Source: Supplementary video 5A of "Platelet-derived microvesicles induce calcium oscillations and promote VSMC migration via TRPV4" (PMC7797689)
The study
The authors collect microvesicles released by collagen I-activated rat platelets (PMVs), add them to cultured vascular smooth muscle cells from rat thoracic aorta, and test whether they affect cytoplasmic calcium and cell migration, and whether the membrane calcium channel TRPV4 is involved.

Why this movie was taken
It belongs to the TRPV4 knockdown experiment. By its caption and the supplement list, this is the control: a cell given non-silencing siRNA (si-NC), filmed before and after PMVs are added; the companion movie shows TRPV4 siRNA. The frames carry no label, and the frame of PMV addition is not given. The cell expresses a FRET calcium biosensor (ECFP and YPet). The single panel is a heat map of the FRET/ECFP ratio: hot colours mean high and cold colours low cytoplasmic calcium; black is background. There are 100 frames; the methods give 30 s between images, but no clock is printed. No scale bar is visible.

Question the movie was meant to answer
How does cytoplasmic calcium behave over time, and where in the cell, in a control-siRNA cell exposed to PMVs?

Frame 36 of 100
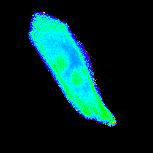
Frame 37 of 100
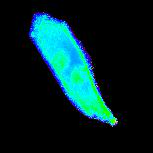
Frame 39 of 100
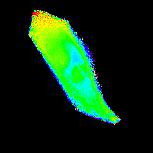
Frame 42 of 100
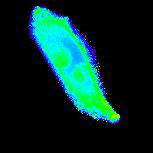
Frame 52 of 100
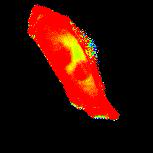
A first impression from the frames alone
After the whole-cell jump, calcium spikes build to one whole-cell event, then become local and stop. The 20 images before the jump contain two modest bursts (21-22 and 34). After frame 36 the cell fires at 38-39, 41, 44, 46-48, 52, 56, 61 and 64. Spacing starts at about 2-3 images, widens to about 3-5 after frame 48, and firing ends after 64. Size and spread grow up to frame 52, and the later bursts are mostly confined to the broad end. This is a train with a start, a crest and an end, not a plateau. If microvesicles arrived at frame 36 (inference: addition is not marked), they would raise spike frequency and spread instead of setting a new calcium level. The decline could reflect partly emptied stores, recovering release channels, desensitised entry channels or a used-up stimulus. An average over cells would turn such a train into a low, smooth rise and hide the mechanism.

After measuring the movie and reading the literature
One muscle cell's calcium burst starts and stops
In the one cell filmed, eight calcium excursions followed the probable addition of platelet particles, growing to one whole-cell flash and then shrinking and stopping within about 13 minutes, but the cause is untested and the movie's first 15 images really belong at its end.

What is missing comes first: addition is unmarked, no vehicle cell belongs to this experiment, and none of five other movies repeats the pattern. Everything below concerns one cell.

The spike train is real. The cell's median heat index stays near 0.35 in frames 16-35, apart from modest bursts at 21-22 and 34. After frame 36 it makes eight excursions, at 38-39, 41, 44, 46-48, 52, 56, 61 and 64, returning to 0.36 between them. High frames are 1 of 20 before, 11 of 29 in 36-64 and 0 of 51 after; before against all later frames is not significant (p = 0.45), so this is an episode and not a lasting change. Peaks rise to a whole-cell flash at 52, then fall by almost half (shuffle p = 0.016, post hoc). Spacing widens from about 2.3 to 4 images (p = 0.03, post hoc).

Three details change. Early spikes are graded from the broad end as later ones are, so the course is local, whole-cell, local; frame 46 is hottest at the opposite end. Small edge rises continue to about 78. Almost every spike fills one 30-s image and colour saturates, so growth is under-sampled.

The most useful finding concerns the file. Frames 1-15 continue frame 100: outline and pixels match across 100 to 1 and break at 15 to 16. The recording runs 16-100, then 1-15, probably from sorting names as text (inference). This leaves 20 baseline images, or 600 s, before the shift at 36, matching Fig 5C, and makes 36 the likely addition. In the final silence the cell also retracts, mainly after frame 80.

The interpretation is partly supported. Spikes rather than a new level are seen. That PMV content causes them, and why they end, is untested. Against it: the cell Fig 2C labels DMEM steps and oscillates in its movie, while the supplement lists that movie as PMVs. 4C spikes on a raised level. The TRPV4-siRNA movie has 20 distinct images.

The paper reports oscillations and peak frequency but, where read, no single-cell train or its end. Fig 5B shows frame 52 as '~100 s' and 48 as '~500 s', reversed relative to the movie. That asynchronous waves sum to a maintained mean is already in print (PMC3567057); TRPV4-driven oscillation is known elsewhere (PMC9008486). This is a new case of a known kind. Next: order-checked traces from the 13 si-NC cells, with vehicle.

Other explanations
1. Mechanical or medium disturbance at addition, not PMV content (about 25 %). For: shift and outline change at 36; TRPV4 is mechanosensitive; the Video 2A cell, labelled DMEM in Fig 2C, steps from 0.31 to 0.56 at frame 4 and gives about 10 peaks. The supplement lists 2A as PMVs, so list or figure is wrong. Against: Fig 2D's DMEM mean (n = 10) is flat.
2. Spontaneous cluster (about 15 %). For: bursts at 21-22 and 34; p = 0.45 over the whole later record. Against: 11 of 29 high frames against 1 of 20 before, p = 0.016, directly after the shift.
3. Failing health, retraction or bleaching contributes to the end (about 25 %, overlapping the others). For: after 80 the cell shrinks, leaves beads behind and the index falls below baseline. Against: spikes stop at 64, about 15 images before the main shrinkage.
4. The strict growth to a crest is sampling chance (about 40 %, overlapping). For: single-frame spikes at 30 s, saturated colour. Against: shuffle probability 0.016, post hoc; area agrees.
5. Frame order creates the train (under 3 %). Only frames 1-15 are displaced; 16-100 run on except at 36.

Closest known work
Nearest opened: PMC7797689 (source): same cell and stimulus, oscillations and peak frequency. Left as new: in one cell, the train's local-whole-local course and its end.
PMC3567057 (opened): rat aortic smooth muscle; cites waves from an initiation site in cultured human vascular smooth muscle and states that asynchronous single-cell oscillations sum to a maintained average rise. Same: repeated waves, masking by averaging. Differs: endothelin, store depletion through IP3 receptors, no microvesicles. The first reader's averaging point is therefore known.
PMC9008486 (opened): a TRPV4 agonist evokes oscillations in trabecular meshwork cells, absent with antagonist or calcium-free saline; need TRPM4, probably stores. Differs: cell type, agonist, oscillations on a plateau.
PMC10816018 (opened): review of TRPV4 and calcium oscillations; cites the source and notes desensitisation to heat.
PMC1459146 (abstract in search only): oscillation frequency sets airway smooth muscle contraction.
PMC8481604 (abstract in search only): PMVs change smooth muscle phenotype; no calcium train there.

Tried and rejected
Frame 16 as the addition: rejected, a splice.
Repeated frames in the main movie: none, while the same test finds them in 2B, 3C and 5B.
A new calcium level after 36: rejected, 0.358 between spikes against 0.350.
A lasting rise in firing after 36: not supported, p = 0.45 over all later frames.
'Later bursts become local' as a late feature only: rejected, the first spikes are graded alike.
5B as a clean negative control: rejected, 20 distinct images, order and addition uncertain.
2B as the DMEM control as listed: rejected, it responds strongly and is the cell Fig 2C labels PMVs.
Peak detection by prominence also picks tiny changes in noisy baselines (2B, 5B), so peak counts there are not evidence.
Could not be run: spike counts in the 13 si-NC cells, vehicle trains, faster sampling, store or second-dose tests.
Five searches of open papers found no such train after PMVs; closed papers were not searched.

